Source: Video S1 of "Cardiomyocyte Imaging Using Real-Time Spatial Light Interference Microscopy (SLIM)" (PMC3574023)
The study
The authors build a faster version of SLIM, a label-free quantitative phase microscope added to a phase contrast microscope, and use it to measure movement of cell mass in live heart muscle cells. The cells are ventricular cardiomyocytes from 0-2 day old Sprague-Dawley rats, cultured on collagen-coated glass-bottom dishes. No drug treatment or genetic change is described.

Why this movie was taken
It is the time-lapse of one beating cardiomyocyte, used to test the instrument on a fast-moving living sample and to supply data for analysis of mass transport. Single panel, 40x objective, no fluorescent marker. Colour is optical phase in radians (bar from -0.70, dark blue, to 1.40, dark red); the phase map can be read as a 2D map of dry mass density. Each image is computed from four phase-shifted exposures, giving 12.5 images per second (0.08 s apart); the printed clock runs from 0.00 to 11.92 s. The scale of this view is not stated.

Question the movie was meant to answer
How do the shape and the phase (mass) distribution of the cell change over time, where, and with what time pattern?

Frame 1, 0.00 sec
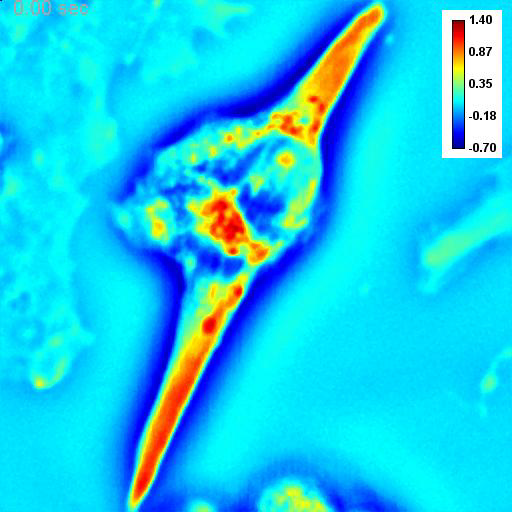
This neonatal ventricular cardiomyocyte is a self-contained contractile unit, with two tapered arms running from opposite sides of a broad central body. In heart cells generally, an action potential lets in calcium, which triggers further release from the sarcoplasmic reticulum. Calcium bound to troponin lets myosin pull on actin, and the sarcomeres shorten until calcium is pumped back and the cell re-lengthens. Isolated neonatal cells often fire spontaneously. The movie reads only the mechanical end of this chain, as shifts in dry mass; voltage and calcium are not reported.

The arms carry high, fairly even phase, so they are thick, protein-dense or both, probably with myofibrils packed along their length, though no striations are resolved. The body is far patchier: a dense granular cluster lies at its centre, probably mitochondria and other organelles, with more granules where the arms join. The smooth oval region near the upper arm, holding one compact dense spot, may be the nucleus with a nucleolus. The very low phase bordering the cell is largely a phase-contrast halo, so low values there and inside the body are not simply missing mass.

One frame cannot show whether the cell is resting or mid-beat; this shape is the reference. If the arms hold the contractile machinery, shortening should run along their axis and drag the body's granules.

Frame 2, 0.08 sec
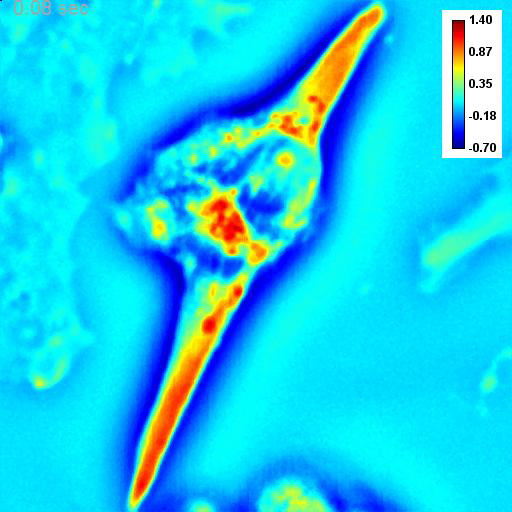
The cell is mechanically quiet over this interval. Both arm tips, the granules where the arms join the body, the central cluster and the probable nucleolus all hold their positions. Phase is less steady than position: it falls by about 0.03 rad, roughly 4%, over the arms and much of the body, most visibly along the cluster's lower edge, while the empty background does not change. With nothing displaced, this does not show mass being moved; it could be the last settling of an earlier beat, or a difference in how the first image was reconstructed.

In neonatal rat cardiomyocytes generally, shortening develops over roughly a hundred to a few hundred milliseconds, so 0.08 s in the fast part of a twitch should displace granules visibly. Their stillness argues against the cell being in mid-shortening or rapid re-lengthening. It is most likely between beats, with cytosolic calcium low and few myosin heads pulling on actin, though a brief pause at peak contraction would look the same. The pair gives a good baseline for position, but warns that a few percent of phase can change without movement.

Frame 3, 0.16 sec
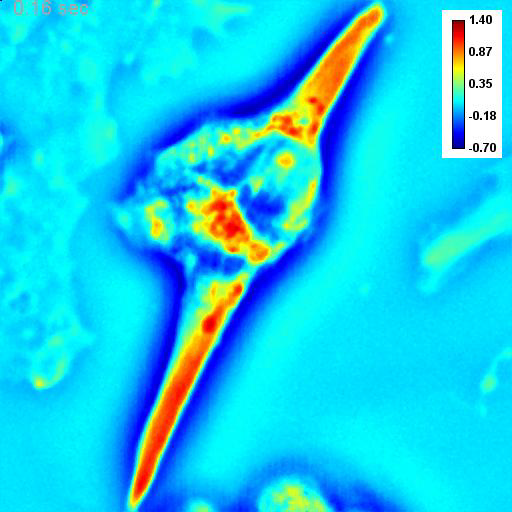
The cardiomyocyte now begins a twitch. Its inner contents compress along the long axis and spread sideways: granules at the base of the upper arm, and to a lesser degree the probable nucleolus, shift toward the body's centre, the uppermost granule of the lower arm rises to meet them, and the body between those two arm bases shortens by about 1.6%. The broad-side granules move outward and an elongated dense band along the opposite, narrow side slides toward the lower arm. Neighbouring debris stays put, so this is not stage drift. This probably reflects calcium-activated sarcomeres starting to shorten, with nearly constant cell volume pushing soft cytoplasm out sideways.

The arm tips follow inward only by a small fraction of this movement, presumably because they are anchored to the collagen by slightly yielding attachments. With tips held, arms that shortened alone would pull their bases outward. Instead the bases move inward, so the arms are if anything stretched slightly, and the shortening zone lies mainly in the body. This weakens my earlier arms-only picture. The arms narrow by 2-3% while phase along their core rises, perhaps because they become thicker in height, but focus or motion between the four exposures could contribute. The inward shift favours rest, not peak contraction, as the preceding state.

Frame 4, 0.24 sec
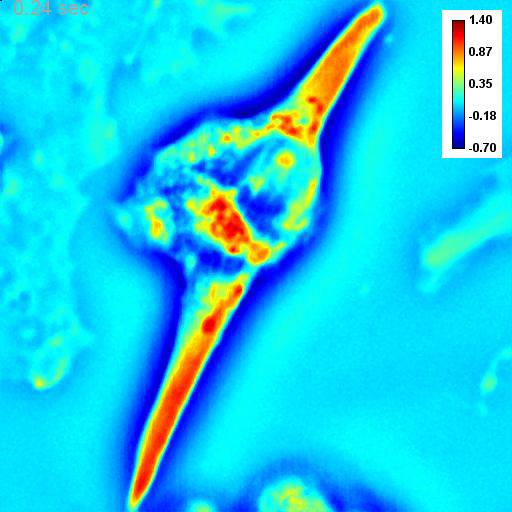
The cardiomyocyte has begun to re-lengthen. About a third of the displacement reverses: the granules at the upper arm's base and the probable nucleolus move back toward the upper arm, the lower arm's top granule slips down again, the band on the narrow side slides back, and the broad-side granules nearest the upper arm move inward. Granules at the far end of the broad side do not return yet and sit as far out as before or slightly farther, so the sideways bulge outlasts peak shortening there, probably because soft cytoplasm yields with a delay.

Shortening therefore peaked near 0.16 s or between exposures, and this is a small, brief twitch. During relaxation in heart cells generally, calcium is returned to the sarcoplasmic reticulum by SERCA and extruded by sodium-calcium exchange, while titin and the stretched attachments help restore length. The arm tips stay almost in place, consistent with firm anchorage. Phase near the upper arm's base falls back a little, in step with the re-lengthening, but one beat cannot separate real thickening from focus.

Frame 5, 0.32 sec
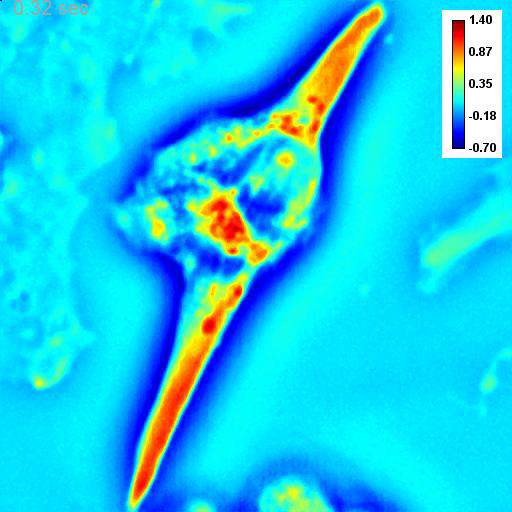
The cardiomyocyte completes most of its re-lengthening in this interval. The broad-side granules, including those at the far end that had lagged, move back inward, the lower arm's top granule and the small dense granule at the central cluster's lower edge slip toward the lower arm, and the narrow-side band returns; over 90% of the twitch displacement has now been undone. The probable nucleolus and the granules at the upper arm's base move least, having already partly returned. This rules out a pause in a longer contraction.

Compression appeared within about one frame, whereas recovery has taken two. That asymmetry fits heart muscle generally, where calcium release is abrupt but removal and cross-bridge detachment take longer; passive, viscous recoil of the cytoplasm may add to the lag. Phase along the upper margin of the broad side dips slightly, probably as the bulged edge draws back, although a focus change could do the same. Both arm tips remain almost in place.

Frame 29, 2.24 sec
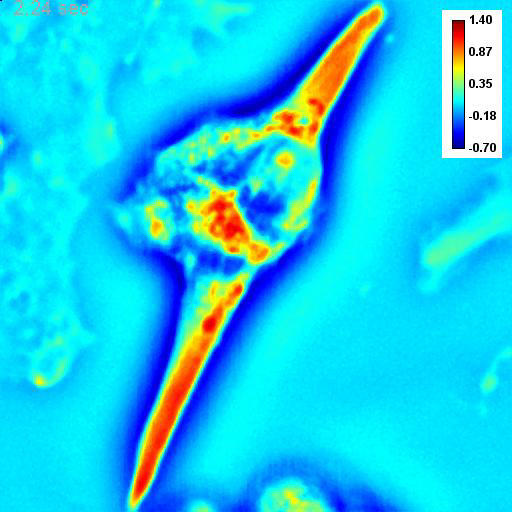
The cardiomyocyte has kept beating and is caught here in the compressed phase of a later beat. Compared with 0.32 s, the broad-side granules sit outward and the lower arm's dense granules nearer the body, the same pattern as the first twitch. This is the sixth compression since the one at 0.16 s, so beats have come about every 0.35 s on average, or 2.9 per second. The spacing is not perfectly even, roughly 0.3 to 0.4 s: the last two compressions, at 1.92 and 2.24 s, are only about 0.3 s apart. With only about four images per beat, the true peak and exact interval remain uncertain.

That rate is plausible for spontaneously firing neonatal rat cells, which averaged 129 beats per minute in one set of cultures (PMC3440323), though the pacemaker source is unseen. It also means the stillness at 0.00-0.08 s was probably a short gap between beats, not a long rest.

After several beats the arms, central cluster and probable nucleolus keep their arrangement and the tips stay nearly fixed. Beating therefore moves mass back and forth with little net transport, probably because the cytoskeleton and adhesions recoil elastically.

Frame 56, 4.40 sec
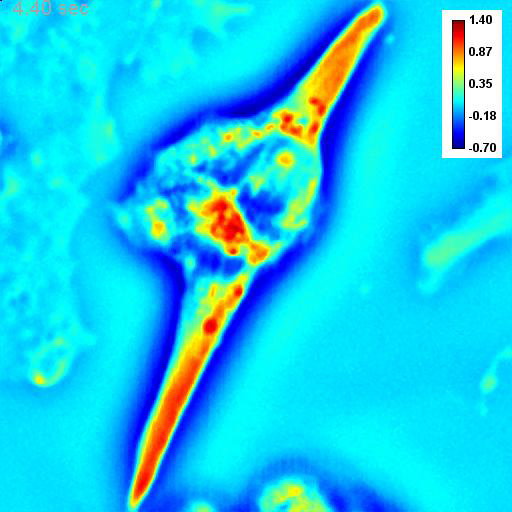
The cardiomyocyte is still beating in the same pattern and is now almost fully re-lengthened. In the latest beat the body is relaxed at 4.16 s, compressed by 4.24 s, partly recovered at 4.32 s and nearly back at 4.40 s. The broad-side granules jump outward within one frame and return over two, while the lower arm's dense granule moves toward the body and then returns. This repeats the first twitch's asymmetry and supports fast activation followed by slower relaxation, as expected if calcium removal and cross-bridge detachment set the pace. Six beats separate 2.24 from 4.24 s, about 3 per second.

The arms' phase now looks linked to the beat: near the body it is about 5% higher at 4.24 s than in the relaxed images, while the arms' margins draw in slightly. The arm bases still move inward from nearly fixed tips, so this is not thickening by arm shortening. The arms may be pulled taut and become narrower and taller, although focus change is not excluded.

The tips, central cluster and probable nucleolus keep their places, so mass displacement remains largely reversible. The exception is the upper arm: two dense granules that were separate at the start now form one curved cluster, and those at its base have regrouped, the first sign of slow change that the beat does not reset.

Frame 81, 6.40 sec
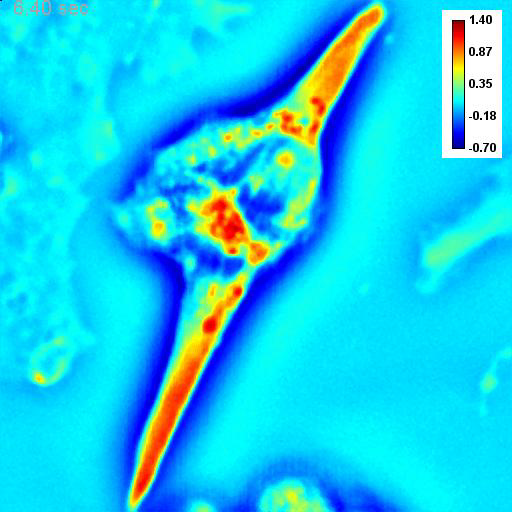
The cardiomyocyte keeps the same beat and resting form, but its rhythm has slowed. It is close to relaxed at 6.16 s, compressed at 6.24 s, then recovering at 6.32 and 6.40 s. The broad-side granules again step outward and drift back over two frames, and the arms near the body read higher at the compressed moment, a further match to the beat. The current image and the one at 4.40 s both fall about 0.16 s after a compressed image, so they compare like with like. Arm tips, probable nucleolus and central cluster nearly superimpose, and the regrouped granules at the upper arm's base change only slightly further.

Only five beats separate the compressions at 4.24 and 6.24 s, about 0.40 s each or 2.5 per second, against six in the preceding two seconds. Two of the gaps reach roughly 0.44 s. Spontaneous firing of cultured heart cells commonly varies from beat to beat (PMC9541716); here the extra time is spent at rest between twitches, which suggests a longer wait for the next action potential and not slower relaxation, though voltage and calcium are not measured. Elastic recoil and firm adhesions probably restore the layout, leaving little net mass transport.

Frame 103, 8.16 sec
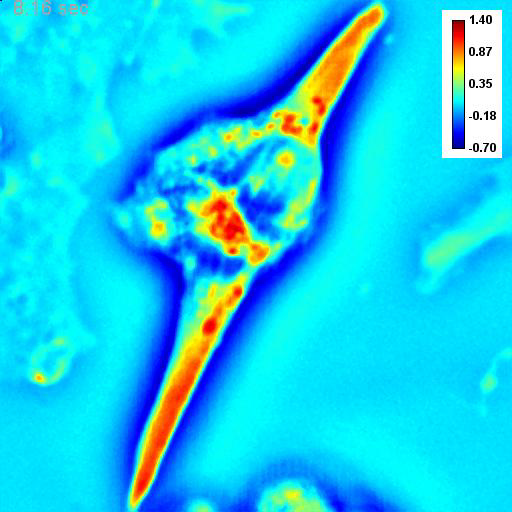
The cardiomyocyte is still beating the same way, and its resting layout is essentially unchanged. It compresses at about 8.00 s, when the broad-side granules step outward and the upper arm near the body reads higher. Relaxation spreads over the next two images and is largely complete by 8.16 s. Because 6.40 s also fell about 0.16 s after compression, the two frames compare like with like: arm tips, probable nucleolus, central cluster and lower-arm granules nearly superimpose.

The clearest net change within the cell is again at the upper arm's base, where the granules have regrouped further, while the nucleolus and cluster stay equally sharp. That contrast favours slow organelle drift independent of the beat over a focus change across the whole cell, though a local change in height could still contribute.

Five beats separate 6.24 and 8.00 s, about 0.35 s each, so the firing rate has recovered from the slower 0.40 s spacing of the previous two seconds to about 2.8 per second. The rate therefore wanders mildly instead of declining. There is no visible fatigue or lasting contracture, which would be expected to leave the cell persistently shortened.

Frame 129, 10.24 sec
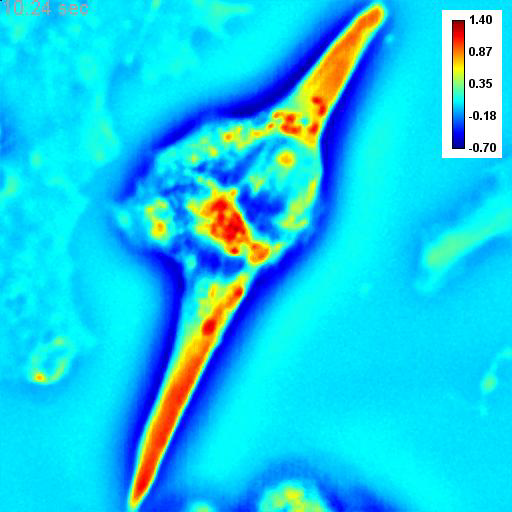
The cardiomyocyte is still beating in the same way, and its relaxed form has held over about two more seconds. In the latest beat its broad-side granules are outward, and the upper arm near the body reads higher, at both 10.08 and 10.16 s, so peak shortening probably fell between those two exposures. By 10.24 s the granules are nearly back. Most of the recovery thus occurs within a little over 0.1 s of the peak, which shows how far the position of an exposure within the beat shapes what a single image suggests. From 8.00 s to this beat there are six beats of about 0.35 s, so firing shows no clear slowing over this stretch.

At the upper arm's base, the dense granules now resolve into more separate spots than at 8.16 s. Fine contrast rises there but not in the arms, the central cluster or the probable nucleolus, which supports slow organelle rearrangement, perhaps from motor transport or repeated jostling, over a general focus change. Elsewhere the tips, probable nucleolus and central cluster keep their arrangement, so net mass transport remains small and local, and recoil probably resets the rest after each beat.

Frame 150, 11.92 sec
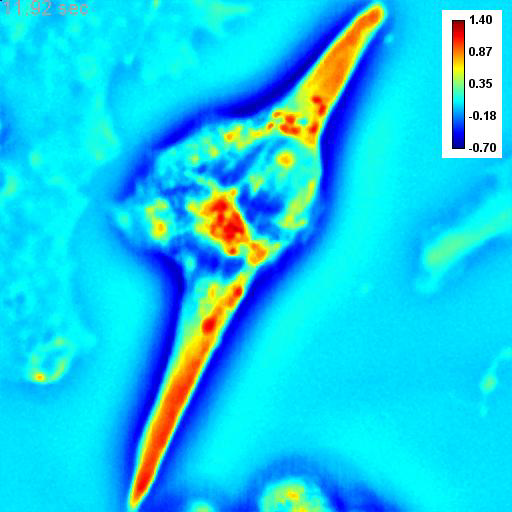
The cardiomyocyte ends the recording in the brief quiet gap between beats, after another complete twitch. It compresses within one frame at about 11.68 s, when the broad-side granules move outward and the arms near the body read higher. It recovers through 11.76 s and is nearly relaxed by 11.84 s. Very little changes in the next 0.08 s, so re-lengthening probably finishes about 0.2 s after compression. This matches the opening stillness and supports reading that as rest.

Only four beats separate the compression at about 10.1 s from that at 11.68 s, about 0.4 s each, so firing has slowed again to roughly 2.5 per second. Over the recording the cell made 33 beats, on average 0.36 s apart, with the rate wandering between about 2.5 and 3 per second while the size of each twitch stayed the same. That separates pacing, which varies, from contraction, which does not visibly tire.

The more separated arm-base granules persist, and the change has built up gradually in one place while other structures kept their sharpness, which favours slow local rearrangement over flicker or general focus drift. The tips, probable nucleolus and central cluster keep their places. Over 12 s, mass mostly moves back and forth with each beat, probably because elastic elements and adhesions restore the resting shape.

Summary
This neonatal cardiomyocyte is an attached, spontaneously beating contractile unit. In heart cells generally, calcium release lets myosin pull on actin, and calcium removal allows re-lengthening; here only the mechanical result is visible. The cell was quiet at 0.00-0.08 s and compressed along its long axis by 0.16 s, as arm-base granules moved inward, the probable nucleolus followed slightly and broad-side granules moved outward. It had recovered by about a third at 0.24 s and over 90% at 0.32 s. The same cycle recurred 33 times, with compressed images at 2.24, 4.24, 6.24, 8.00, 10.08 and 11.68 s among them. Beats came on average every 0.36 s (2.8 per second), but not evenly: about 3 per second at 2-4 s, 2.5 per second at 4-6 s and again at the end. Twitch size did not decline. Compression took about one image and recovery two, consistent with slower calcium clearance and cross-bridge detachment. The arm tips moved only slightly, and probably elastic recoil and adhesions restored the resting layout through 11.92 s.

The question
The movie answers this largely for shape and timing. In an average beat the body between the arm bases shortens by about 1.3%, its broad side bulges and the narrow-side contents slide toward the lower arm, while the tip-to-tip distance shortens by only about 0.1%. The arms do not shorten: they are stretched by well under 1%, narrow slightly, and read about 4% higher near the body. Frames 0.00 (rest), 0.24 (early recovery), 2.24 (compressed) and 11.92 s (rest) show the pattern, and the kymograph shows it repeating. Mass movement is mostly reversible. Peak shortening and single-beat intervals are limited by four or five images per beat. Phase changes are less certain as mass: summed phase over the cell rises about 3% at each contraction, although dry mass should not change within a beat, so halo, height, focus or motion between exposures must contribute. Mass transport itself was not measured.

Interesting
The dense granules in and at the base of the upper arm regroup gradually, already by 4.40 s, and form more distinct spots by 10.24 and 11.92 s. Organelles may be carried by motors or jostled apart by beating. Confidence is moderate: the cluster and nucleolus stay equally sharp, so general focus drift is unlikely, but a local height change is not excluded. Mitochondrial or lysosomal labels with z-stacks, with and without nocodazole or the myosin inhibitor blebbistatin, would test this.

The body shortens while the arms lengthen slightly, so the arms probably act as tethers that pass twitch force to end adhesions. On stiffer substrates, human stem-cell-derived cardiomyocytes shorten less overall while individual sarcomeres compete, some lengthening as others shorten (PMC13574337); a rigid glass dish may act similarly here. I am confident of the nearly fixed tips, less so of the force or of which sarcomeres are active. Traction force microscopy with labelled sarcomeres and focal adhesions would test it.

A thin neighbouring cell changes slowly without moving with the beat: its rounded protrusion has a ring-like outline from the start, the ring becomes more complete, and the dense spot at its end rises in phase from about 0.55 to 0.75 rad as it draws slightly back toward the cell. This could be ruffling, retraction or a vesicle forming, in a non-muscle cell. The change is fairly certain, the cause is not. Longer imaging with an actin marker, a membrane dye and a fibroblast marker would distinguish these.

